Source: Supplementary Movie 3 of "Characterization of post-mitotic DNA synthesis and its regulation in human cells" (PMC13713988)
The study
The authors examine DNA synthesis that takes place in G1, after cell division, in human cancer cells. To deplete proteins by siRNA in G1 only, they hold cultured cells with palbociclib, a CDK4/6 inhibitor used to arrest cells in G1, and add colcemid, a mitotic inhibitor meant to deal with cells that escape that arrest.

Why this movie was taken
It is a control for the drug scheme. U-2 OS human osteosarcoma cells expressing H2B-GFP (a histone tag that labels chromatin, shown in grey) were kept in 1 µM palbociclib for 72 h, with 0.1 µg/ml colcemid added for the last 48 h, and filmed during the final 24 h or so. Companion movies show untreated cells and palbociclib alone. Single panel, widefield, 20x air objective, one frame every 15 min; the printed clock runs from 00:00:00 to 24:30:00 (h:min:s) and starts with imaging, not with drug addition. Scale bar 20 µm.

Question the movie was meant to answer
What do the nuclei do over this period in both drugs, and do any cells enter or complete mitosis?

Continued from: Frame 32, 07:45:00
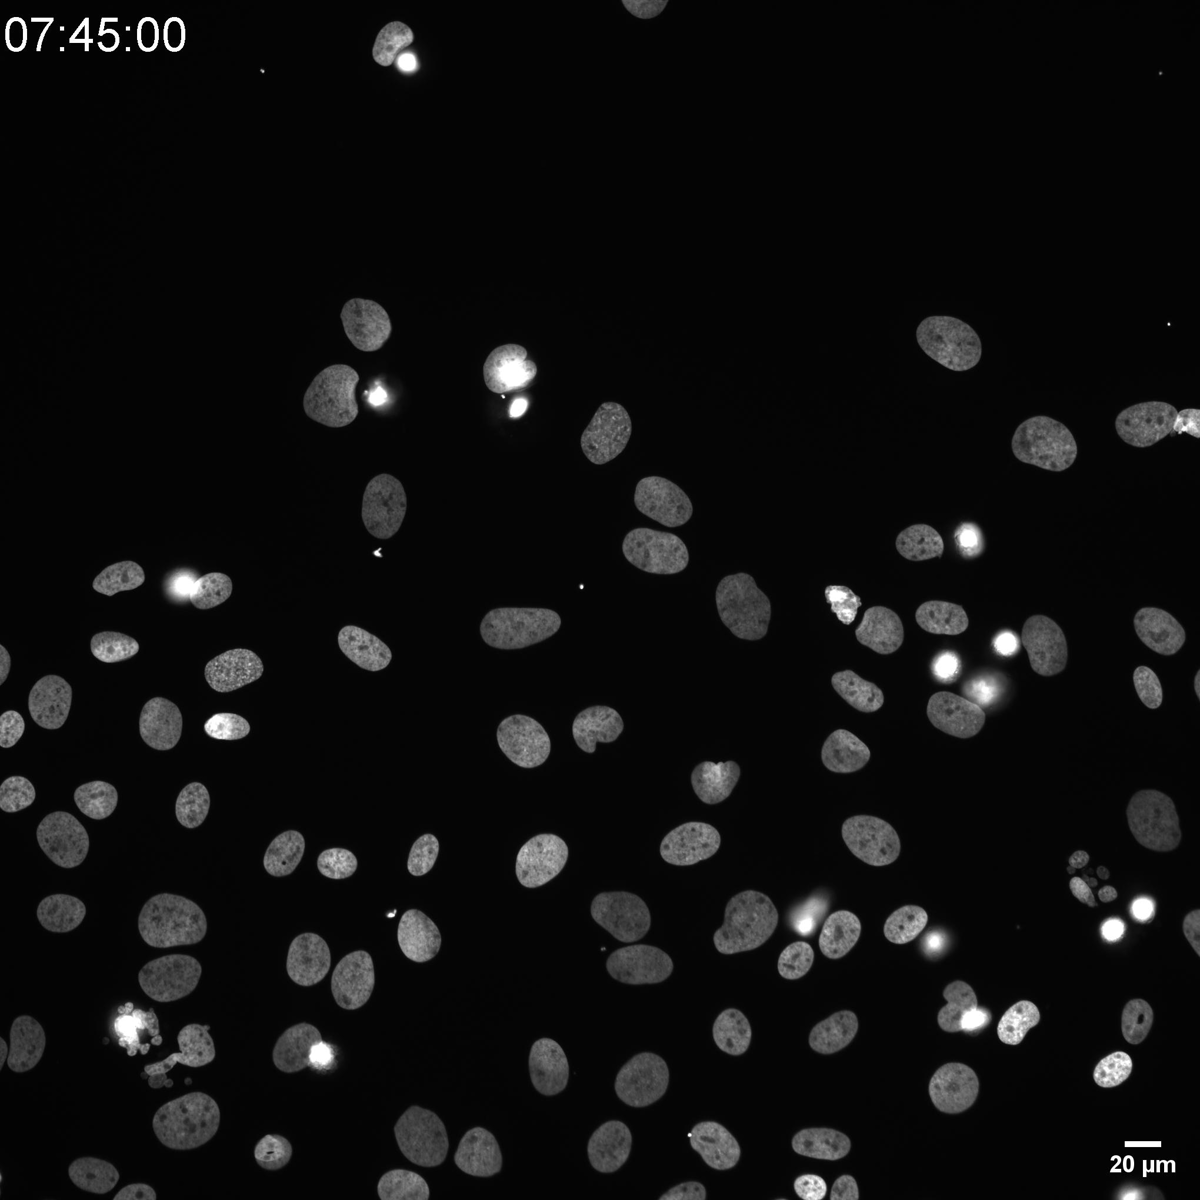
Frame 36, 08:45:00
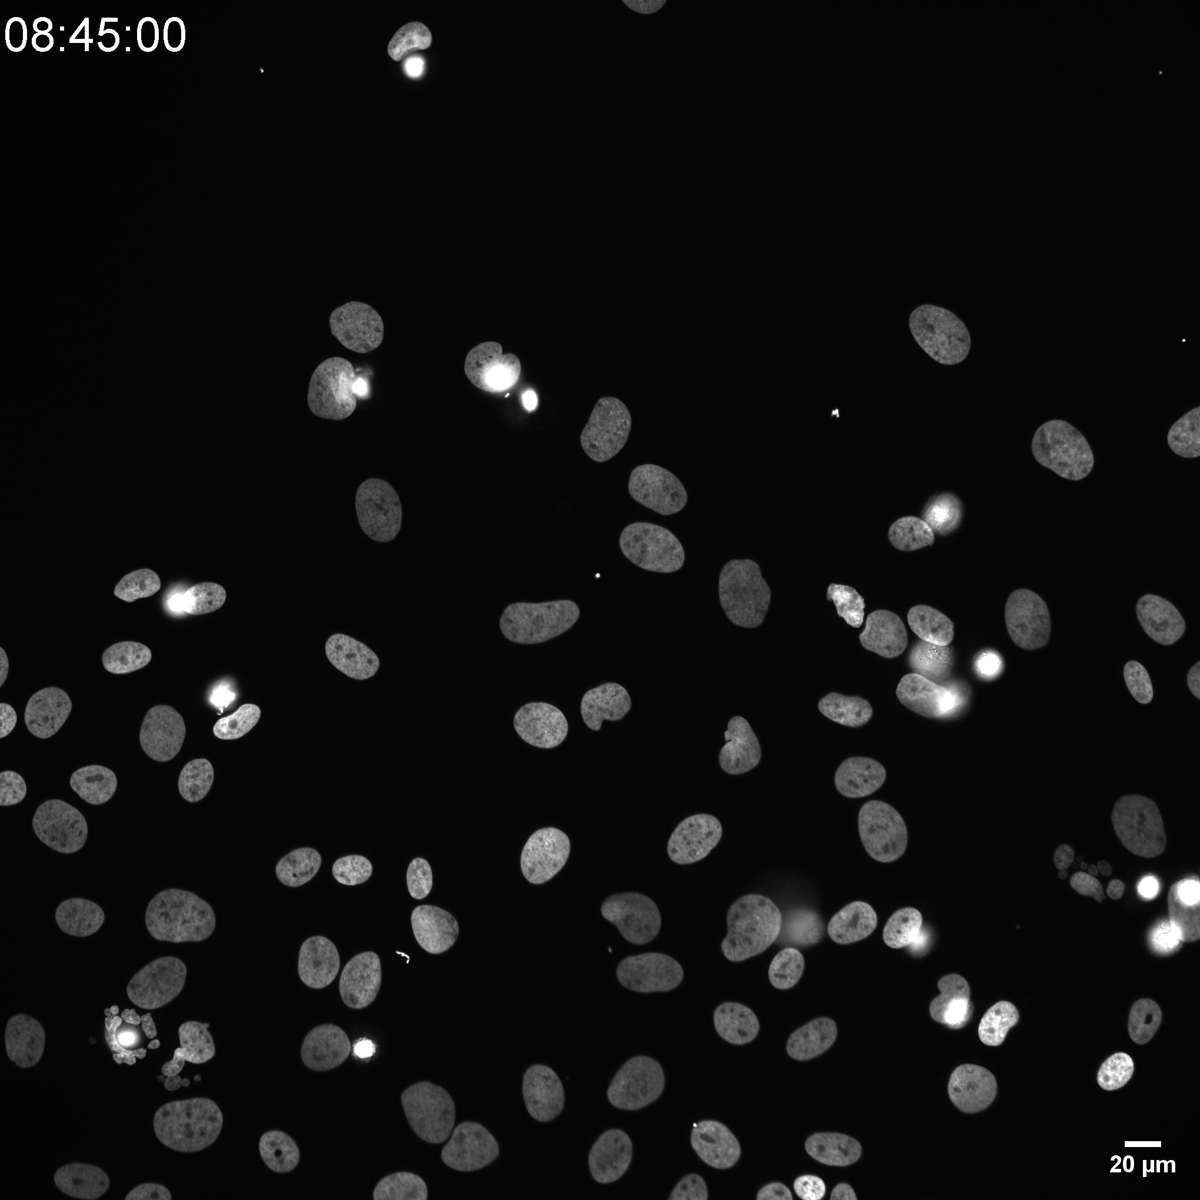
A third cell has escaped the G1 block. In the left-hand group, the coarsely granular nucleus becomes a compact, very bright mass between 08:00 and 08:15, then stays condensed. The second escapee has now been condensed for about 2 h and presses against or overlaps its neighbour's nucleus. Neither separates sister sets, so colcemid is still blocking division even where palbociclib fails.

The condensed cell among the lower central-right nuclei, the first escapee, fades by 08:45 into a broad, diffuse disc. Slippage, death or lifting out of focus could each explain this. Farther up, another bright body abruptly becomes a wider, dim, granular disc, suggesting chromatin decondensing or dispersing in a rounded cell.

At lower left, the small lobes resolve into smooth, separate micronuclei ringing a bright core. This strengthens slippage there, with the core perhaps a dead cell lying over it. The far-right micronuclei persist, whereas the lumpy central-right mass has not decondensed further.

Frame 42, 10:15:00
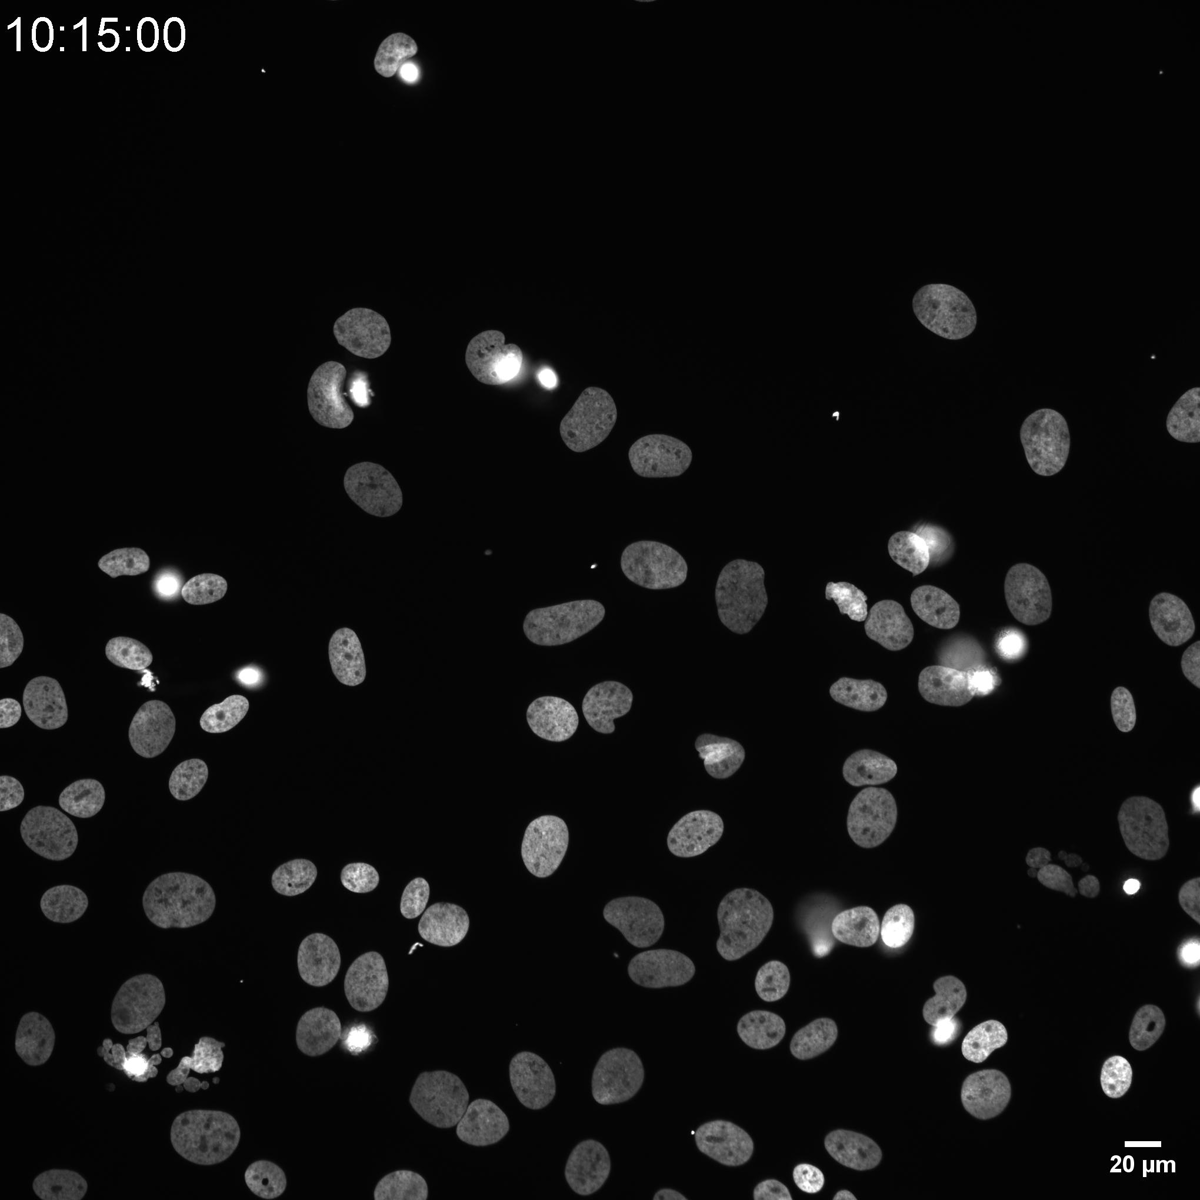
The third escapee is pulled out of shape while still in mitosis, about 2 h after entry, but it does not divide. Its condensed chromatin lengthens from about 09:15, draws into a thin bridge by 09:45, then parts by 10:00 into a larger, round, bright body and a smaller, ragged piece, which lie about 55 µm apart at 10:15. The unequal size, the ragged shape and the distance argue against anaphase. Losing microtubules frees GEF-H1, which activates RhoA and contractility in other cells (PMC7399486); a rounded cell whose cortex contracts unevenly could drag its loose chromosomes apart, but that is my guess, and tugging neighbours or early death could contribute.

The second escapee remains condensed, now about 3 h 30 min after entry. Its neighbour's nucleus has curved into a crescent around it, supporting pressure from a rounded cell.

The first escapee's diffuse disc regains a compact, bright core by 09:15, wanders and blurs again, at times with one sharp and one far out-of-focus part. Its chromatin therefore lies at changing heights in a loosely attached, rounded cell, which makes slippage at 08:45 less likely.

The micronuclei at far right and lower left persist in interphase-like form, and the lumpy central-right mass stays bright. One central nucleus shortens and folds, without condensing into chromosomes.

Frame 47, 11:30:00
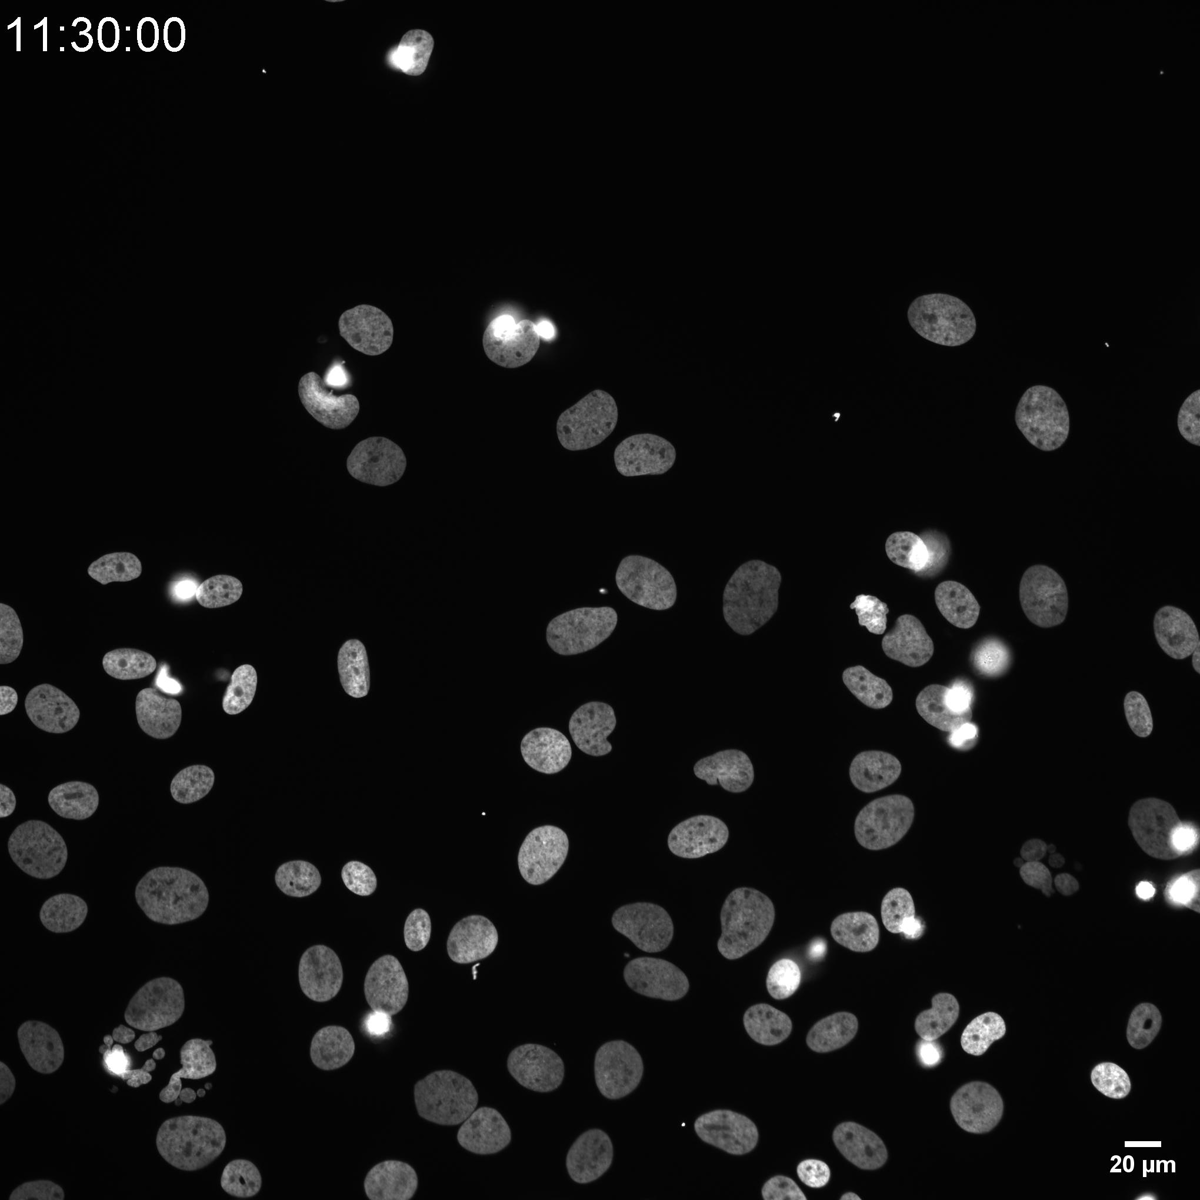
The system gains no new mitosis and completes no division in these 75 minutes; palbociclib holds most nuclei in interphase. The third escapee's two parted chromatin bodies come back together: the round one reaches a neighbour's nucleus by 10:45, spreads raggedly over it at 11:00, draws out toward the other at 11:15 and lies with it as one bright mass by 11:30, leaving only faint bits behind. Separated sisters do not rejoin like this, so the cell was probably stretched but never cut in two. Its chromatin is still condensed about 3 h 15 min after entry.

The second escapee stays condensed about 4 h 45 min after entry, its neighbour's nucleus still curved around it.

The lower central-right disc, most likely part of the first escapee, drifts with its small bright companion onto another nucleus, which brightens by overlap rather than condensation. This again fits a loose, rounded cell moving above its neighbours. The folded central nucleus opens out, so its folding was reversible. Both micronucleated groups persist.

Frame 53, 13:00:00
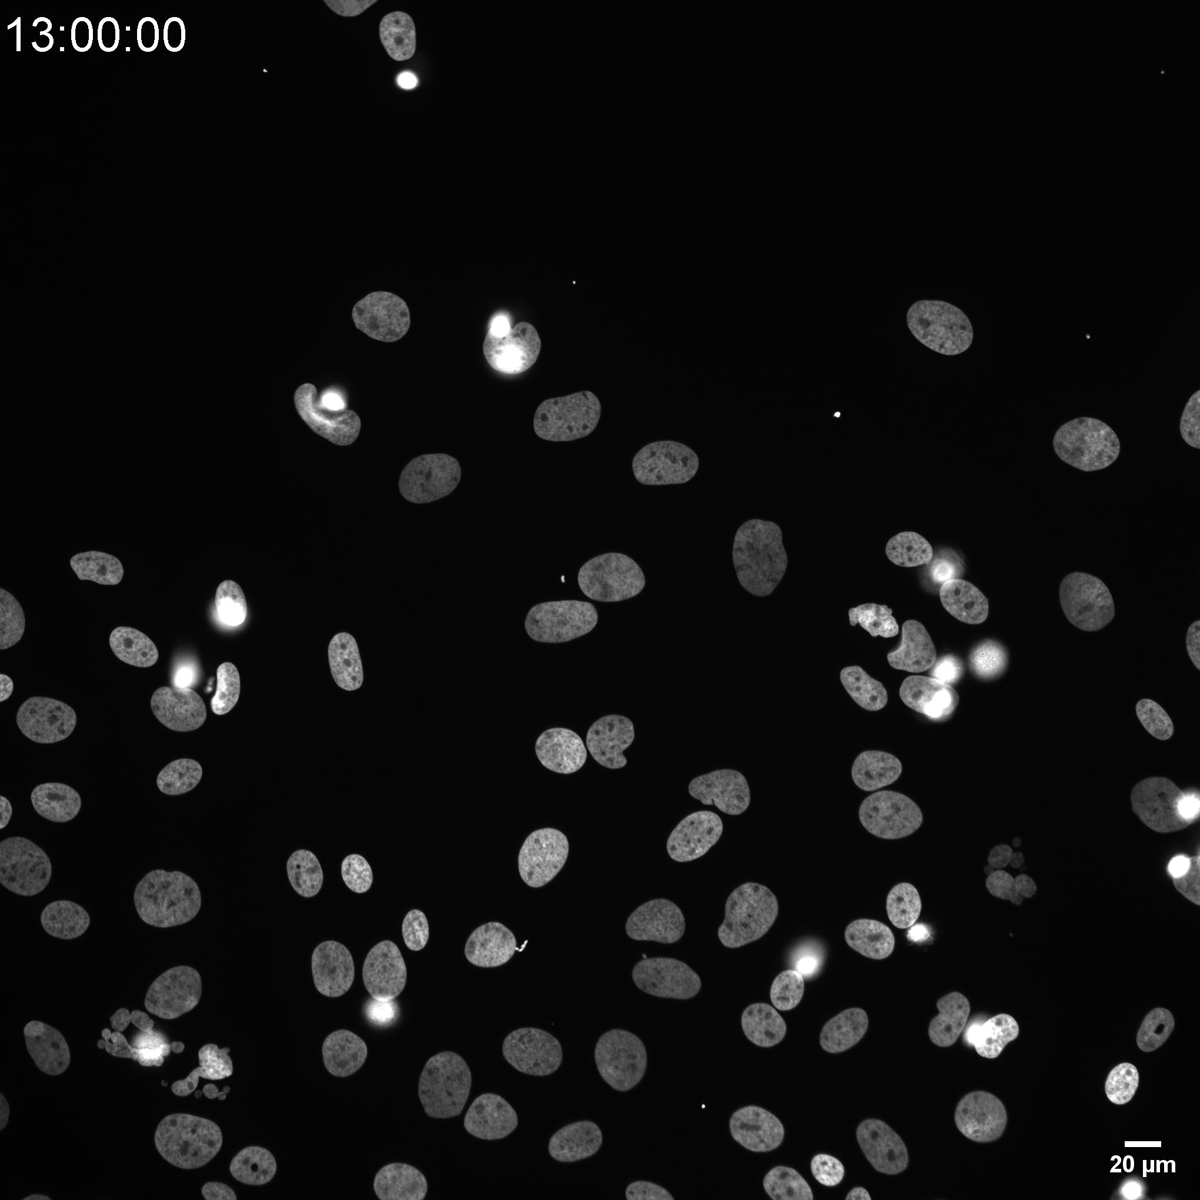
The escape rate has not risen: no attached nucleus visibly enters mitosis in these 90 minutes and none divides. The second escapee is still condensed about 6 h 15 min after entry, its chromatin now rounder and its neighbour's nucleus bent into a deeper crescent around it.

The lumpy central-right mass is now changing again. It broadens, dims and gains a mottled, nucleus-like texture with a lobed outline, while the nucleus beside it becomes indented. Gradual decondensation without separation favours mitotic slippage into one misshapen nucleus, although a dying nucleus spreading out is not excluded.

Elsewhere, living nuclei shed or acquire bright bodies. The lower central-right nucleus returns to ordinary texture once the disc with bright cores slides off, confirming overlap. The top nucleus also emerges smooth and oval. One left-hand nucleus brightens as a round body moves over it. At lower left, the lobed nucleus becomes smaller, brighter and rougher, possibly early death or contraction, beside micronuclei that persist.

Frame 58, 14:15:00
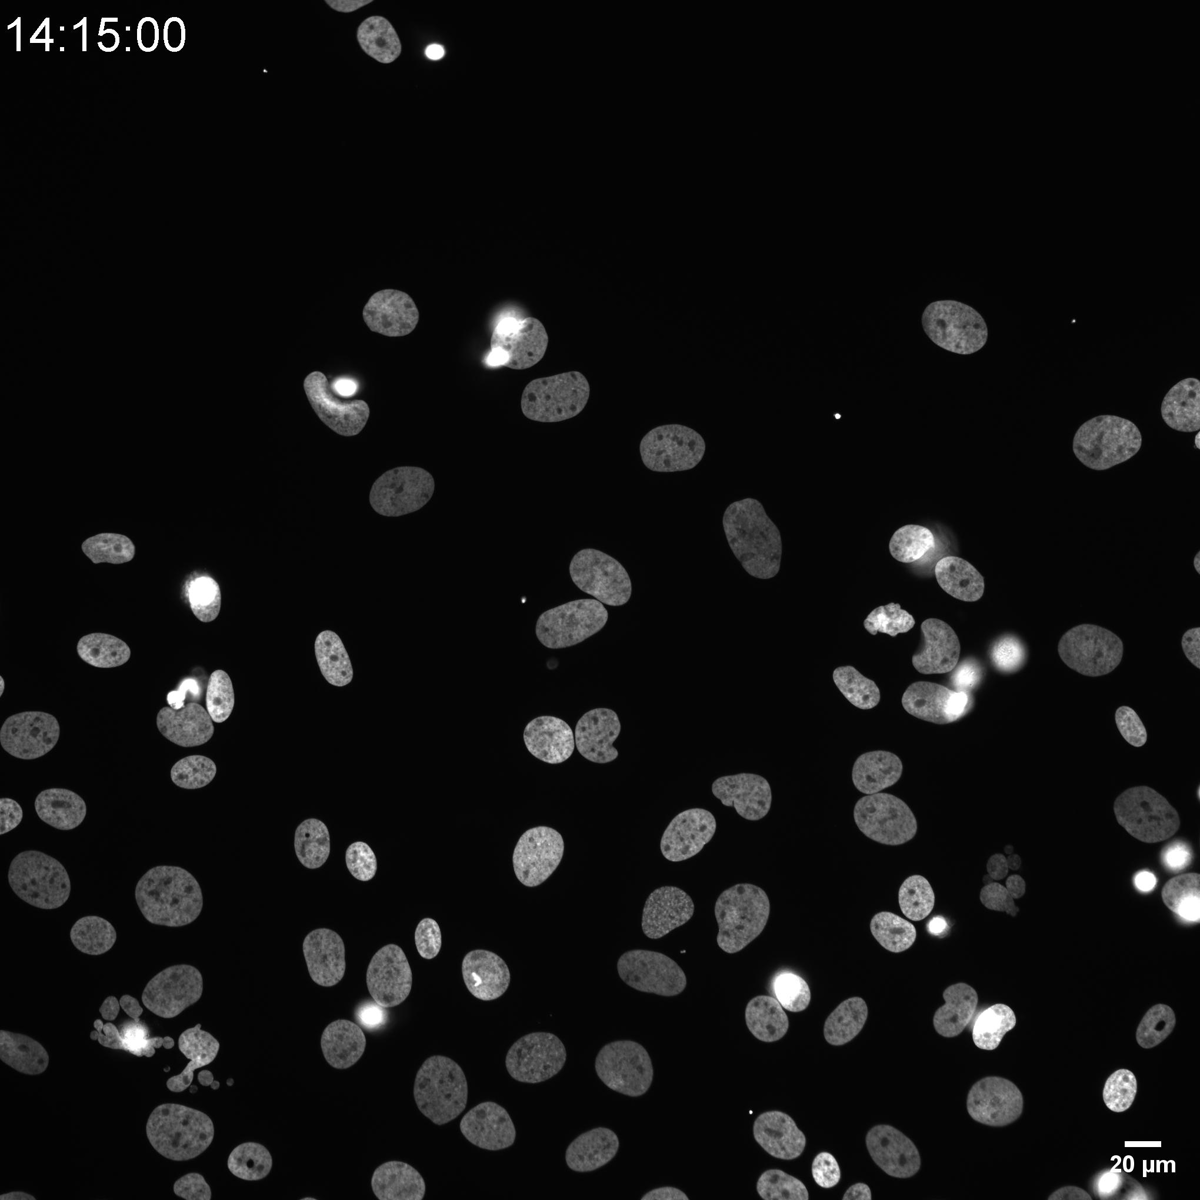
The two-drug block still lets no cell divide, but a fourth may be preparing to escape. In the lower centre, one nucleus turns finely granular and slightly smaller by 14:15, with less distinct nucleoli, as earlier escapees did in prophase; a paler granular nucleus nearby shows that fine granularity alone proves little, so this remains provisional. The second escapee is still condensed about 7 h 30 min after entry, its chromatin compact beside its neighbour's crescent nucleus.

The third escapee starts to change, about 6 h after entry. Its round, bright mass blurs over a neighbour's nucleus until 14:00, then comes into focus at 14:15 as a curved, knobbly band of chromatin. A cell sinking back and flattening after mitotic slippage would do this; apoptotic fragmentation is not yet excluded. The narrow nucleus beside it regains ordinary texture.

At lower left, the lobed nucleus dims and stretches out an arm, so reversible contraction now fits better than the early death I suggested. The micronuclei persist, but the central-right mass remains bright and lumpy, so its proposed slippage has stalled or is very slow.

